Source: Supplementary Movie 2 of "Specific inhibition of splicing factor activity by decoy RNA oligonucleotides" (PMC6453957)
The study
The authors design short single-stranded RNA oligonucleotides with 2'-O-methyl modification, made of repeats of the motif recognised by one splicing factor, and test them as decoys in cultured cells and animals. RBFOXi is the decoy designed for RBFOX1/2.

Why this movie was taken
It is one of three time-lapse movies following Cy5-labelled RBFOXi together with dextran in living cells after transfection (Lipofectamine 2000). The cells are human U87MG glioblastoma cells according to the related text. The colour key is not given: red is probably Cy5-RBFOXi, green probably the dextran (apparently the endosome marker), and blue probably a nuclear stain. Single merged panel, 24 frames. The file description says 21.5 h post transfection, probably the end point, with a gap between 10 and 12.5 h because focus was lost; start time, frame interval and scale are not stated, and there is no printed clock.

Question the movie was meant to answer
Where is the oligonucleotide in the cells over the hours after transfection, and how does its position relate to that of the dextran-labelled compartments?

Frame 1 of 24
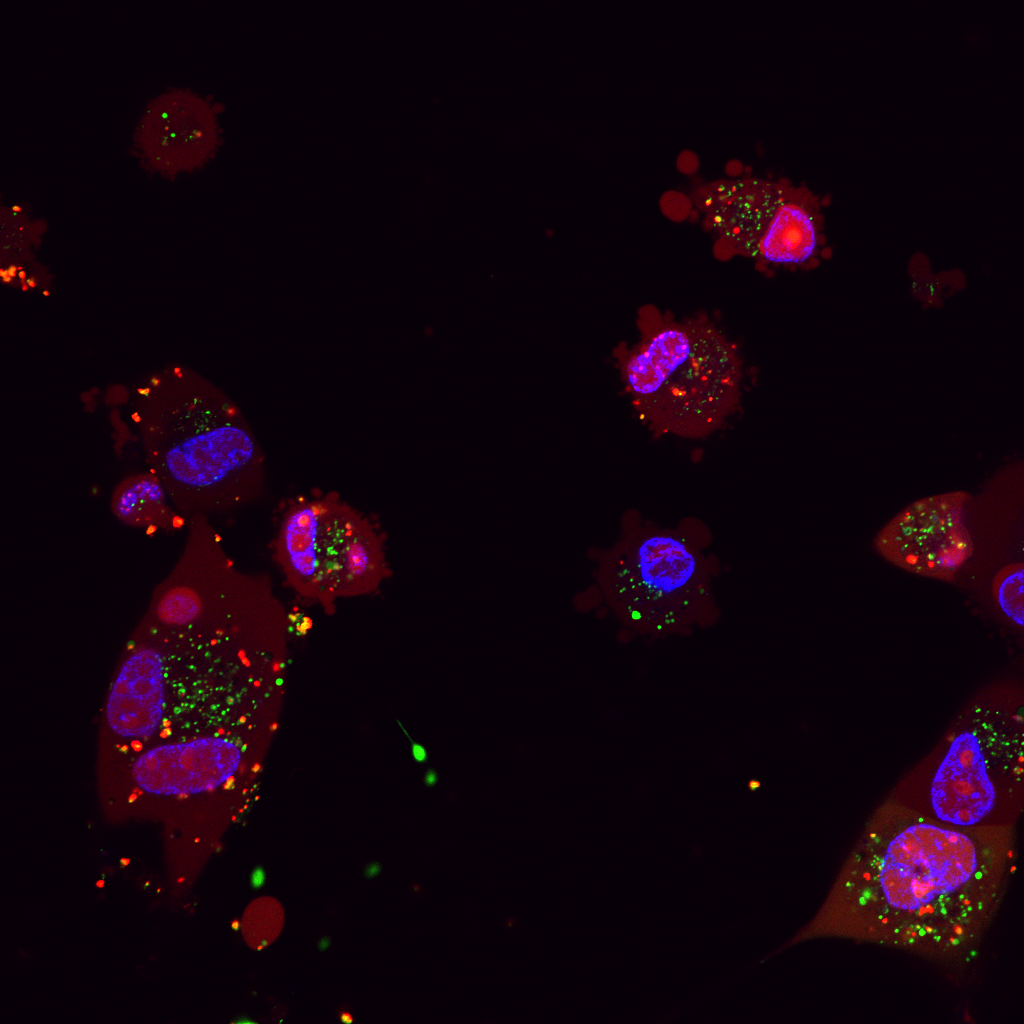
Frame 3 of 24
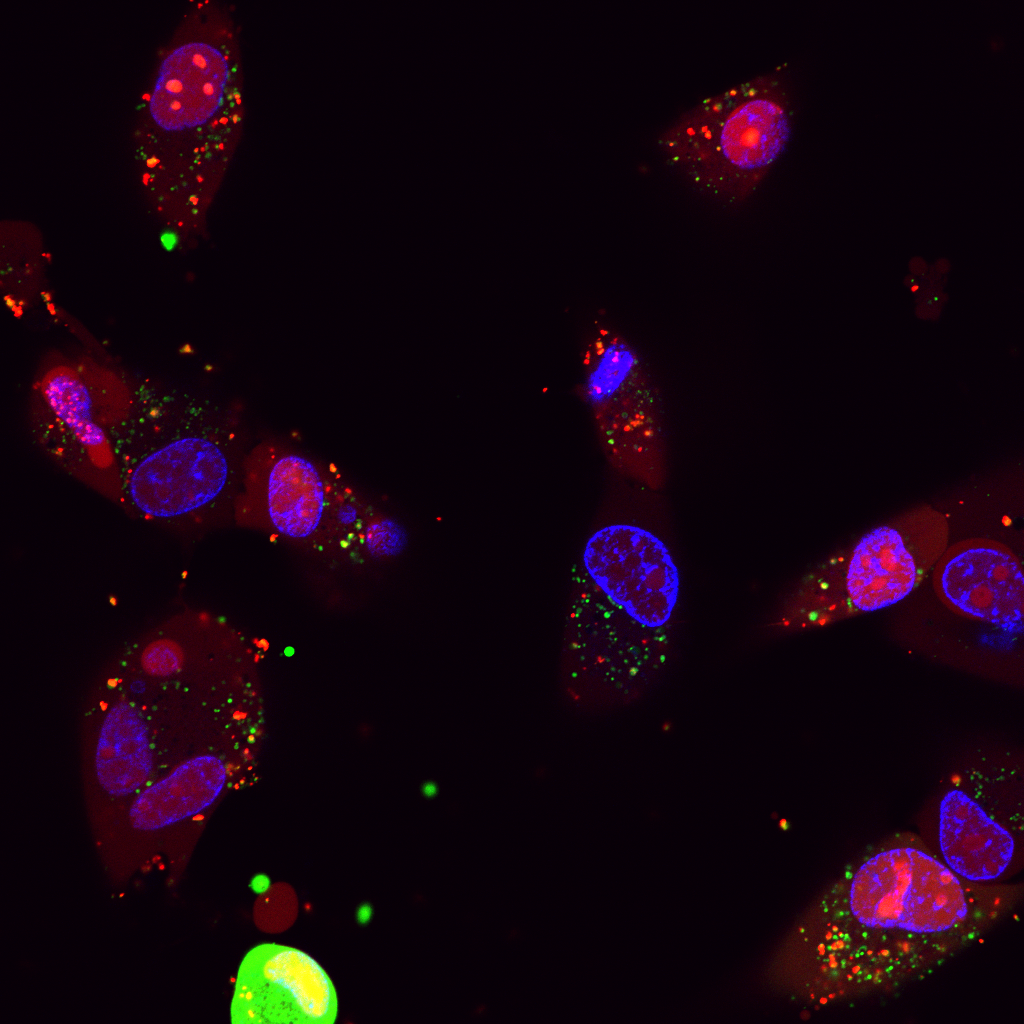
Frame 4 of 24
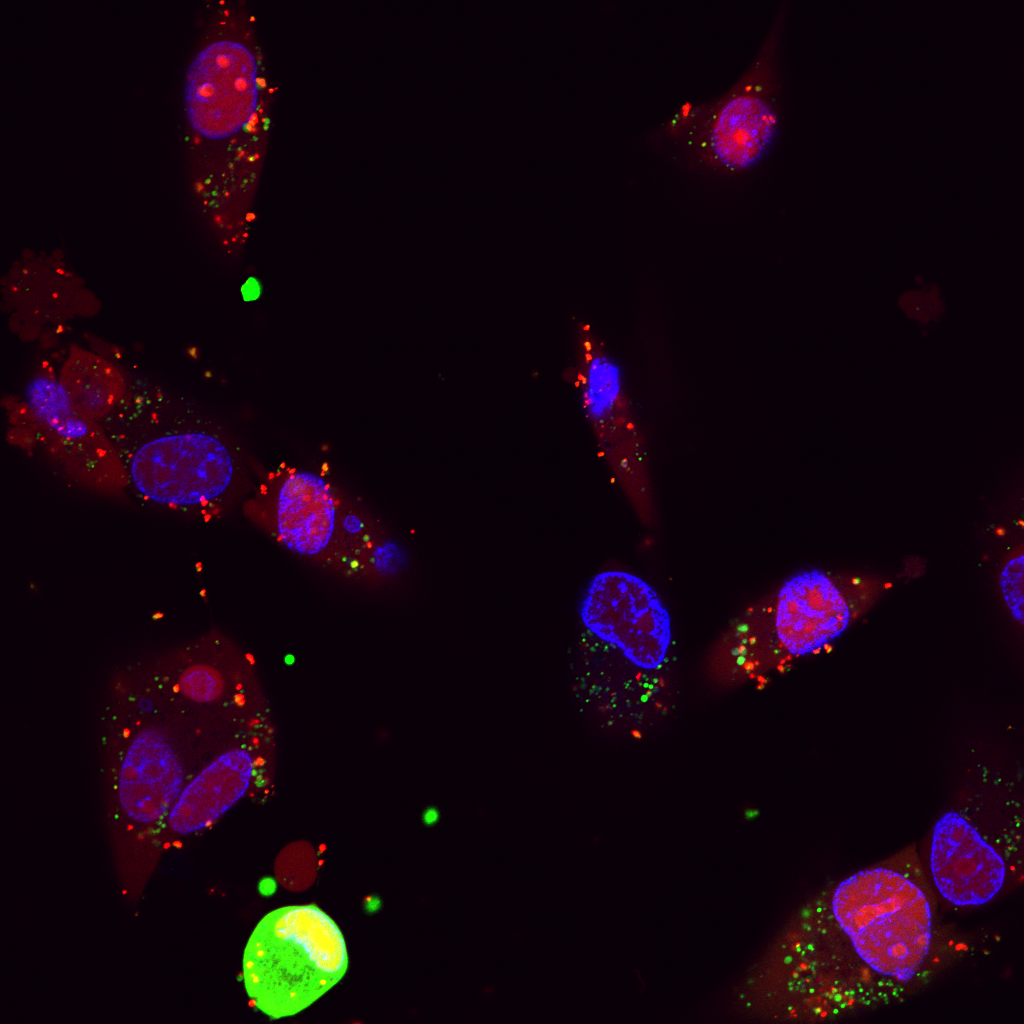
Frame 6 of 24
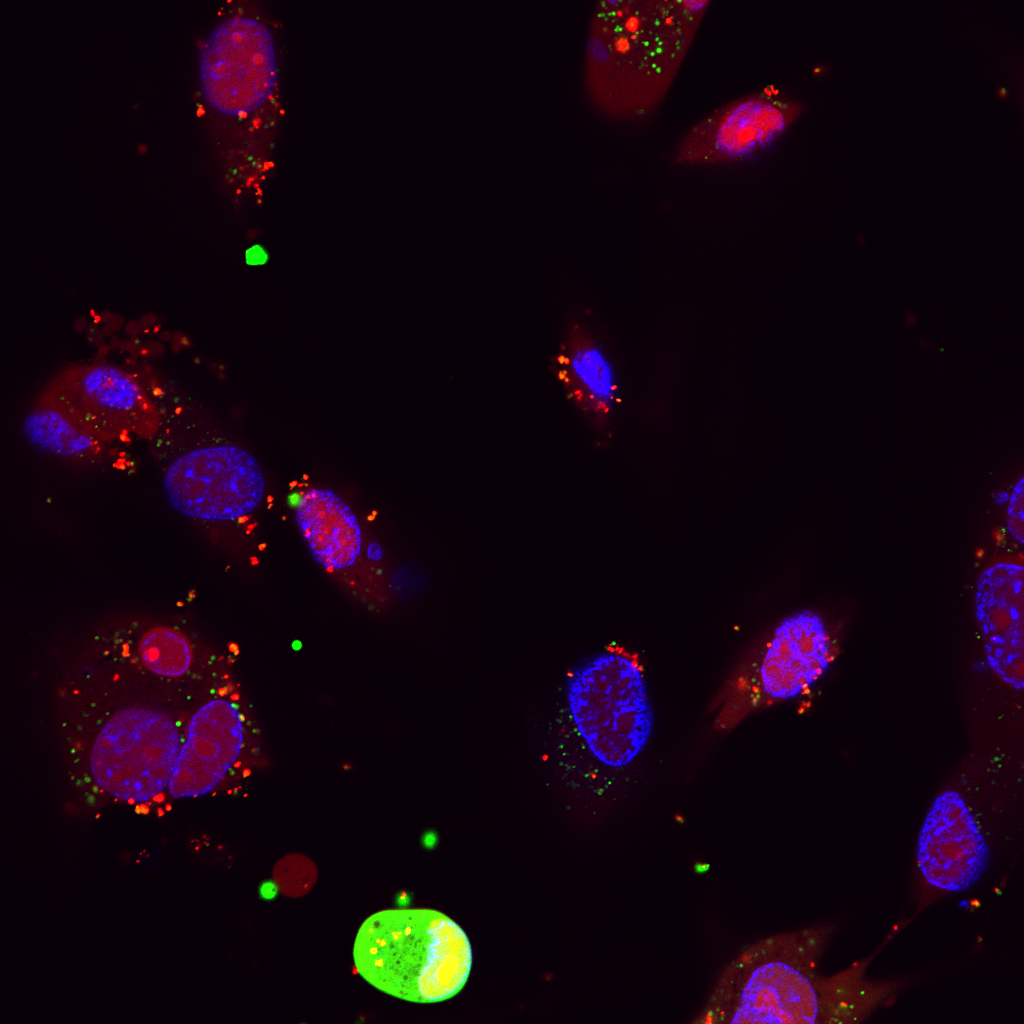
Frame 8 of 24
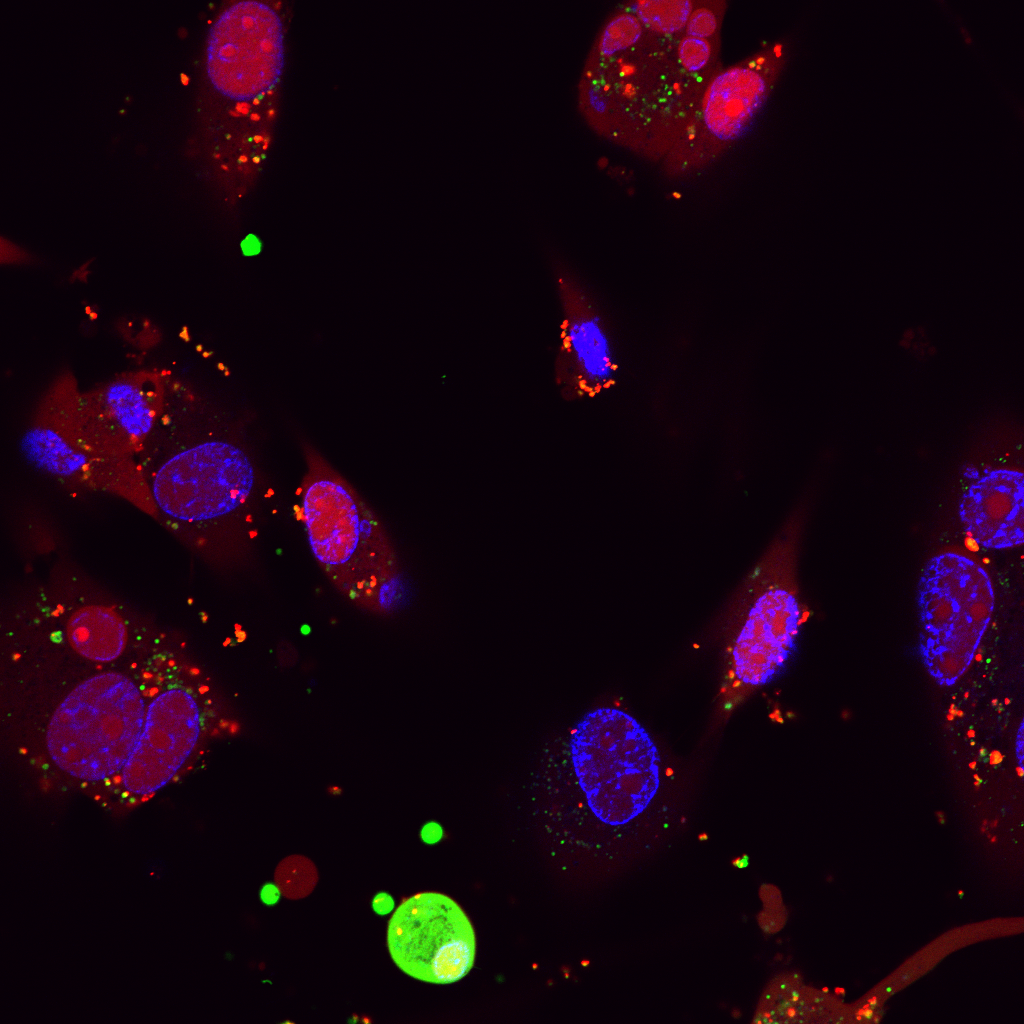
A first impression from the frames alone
A living, attached cell appears to carry diffuse cytoplasmic dextran as well as a strongly RBFOXi-loaded nucleus. Seen: this cell's cytoplasm has a mixed diffuse signal from both the dextran and RBFOXi channels. Equally RBFOXi-rich cells elsewhere show diffuse RBFOXi alone. The cell stays spread, keeps many dextran puncta and holds one of the brightest nuclei, unlike the rounded flooded cell that disappears. Known: dextran does not cross intact membranes, so diffuse dextran implies leaky endosomes or a leaky plasma membrane. Inference: this may be the cell where endosomal rupture released dextran and decoy together and was survived. That would bear directly on the escape route, because the other cells separate the two cargoes. The notes treat dextran as punctate or flooding and do not describe this intermediate state.

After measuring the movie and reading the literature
Four attached cells hold dextran outside their endosomes
In four attached cells of two movies, dextran meant to stay inside endosomes is spread through cytoplasm and nucleus for several frames or more, but three of the four later shrink or break up, and the cell with most dextran does not hold the most oligonucleotide.

What cannot be tested comes first: no frame precedes the event, and there is no damage sensor, impermeant dye or dextran-only control. The cause is therefore open.

Dextran enters cells by endocytosis and should stay in vesicles unless a membrane breaks. In the lower-right cell of Movie 2 it does not. In green alone the whole outline is filled, the nucleus more strongly, and many vesicles remain. With vesicles masked, cytoplasmic green is about 8-12 and nuclear green 20-26, while redder cytoplasm in the same movie has 0.3-0.4. Bleed-through and blur cannot make that. The observation is right, though this nucleus is not the brightest.

In all I find 4 attached cells with free dextran: 2 of roughly 12 in Movie 2 and 2 of 7 in Movie 1, by eye. Movie 3 has no comparable spread cell. A low nuclear green is common in Movies 1 and 2 and absent in most of Movie 3; whether it is slight leakage or bleed-through is unknown.

The interpretation holds in part. These cells stay attached for some time, the lower Movie 1 cell for 12 frames with a steady level. But all 3 with traceable fates shrink, vanish or fragment, and the target's later identity is unproven. "Survived" is therefore not shown. Neither is joint release from ruptured endosomes. The lower Movie 1 cell holds far more free dextran than its own or its neighbours' vesicles, which favours entry through the plasma membrane; the target and the upper cell exceed their largest neighbour only modestly, which leaves rupture possible.

Free dextran does not predict nuclear decoy well: r = -0.09 in Movie 1, 0.36 in Movie 2 and 0.45 in Movie 3, where dextran is near zero and cells are counted repeatedly. The greenest attached cell has a modest decoy signal, and dextran-poor cells have more.

The paper shows these cells without discussing them. Supplementary Fig. 2 at 7 and 8 h is this field, and Supplementary Fig. 3 shows others. The text says only that decoy and endosomes do not co-localise. In such cells the marker is not confined to endosomes, a small caution.

Cytosolic filling of a minority of lipofected cells is known for siRNA (the nearest paper opened), and lipoplex escape is described as a few partial events. My limited search found no match for dextran. I rate this a new case of a known kind, of modest interest. A test would add two dextran sizes before or after the lipoplex, a galectin sensor and an impermeant dye, imaging from the moment of transfection.

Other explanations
1. Endosomal rupture releasing dextran and decoy together: about 35%. For: label was in vesicles; target nucleus is decoy-rich; its dextran excess is modest. Against: many puncta persist; the greenest Movie 1 cell has nuclear R 60-85 while dextran-poor neighbours reach 120-200; no release step.
2. Early damage in cells already on the way to death (compatible with either route): about 50%. For: 3 of 3 traceable cells shrink or fragment; the target blebs in frames 7-9. Against: long attached phase with steady signal; dextran-negative cells also round up, so the excess of death was not tested.
3. Cy5 bleed-through: under 3% for the strong cytoplasmic signal, by controls in the same movie; open for low nuclear green and nuclear bodies.
4. Autofluorescence: under 5%; the Hoechst-only control is black in FITC, few cells.
5. Out-of-focus vesicles: under 3%; processes and nucleus are filled, organelles excluded.
6. Free dye or small labelled fragments: about 5-10%, not excluded.

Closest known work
Nearest opened: PMC4482072, live imaging of lipofected siRNA. Same: a minority of cells show diffuse cytosolic cargo, about 5% at peak, 1.5-2% later. Differs: cargo is siRNA; no fluid-phase marker in the passages found.

PMC6111240 (opened), review: lipoplexes give 1-5 release events per cell, much cargo stays in vesicles, and plasma-membrane fusion or pores are called controversial. It cites ur Rehman 2013, not opened, whose title says transient destabilisation without endosomal lysis. Differs: no dextran-filled attached cell in the passages read.

PMC12217163 and PMC7156650 (abstracts only): membrane damage and RNA cargo often mismatch. PMC7887203 (opened for dextran, no match).

Left as new: only the example, free dextran in 4 attached lipofected cells, in cultures where dextran is used to mark endosomes.

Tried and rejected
Bleed-through and a red-green colour-table mix as the source of the strong cytoplasmic signal: rejected. A release step: none, the state exists at frame 1. Free dextran as a predictor of nuclear decoy: no relation in Movie 1, weak positive in Movies 2 and 3 from repeated cells. Survival: my first draft called it shown; narrowed, since 3 of 3 traceable cells are lost. Vesicle budget: clear in 1 of 3 cells, so the plasma-membrane route was lowered. Automatic tracking of the spindle cell failed after frame 9. One script returned nothing and was rerun. Frame times could not be fixed; matching to Supplementary Fig. 2 suggests about 30 min per frame near frames 5-7.

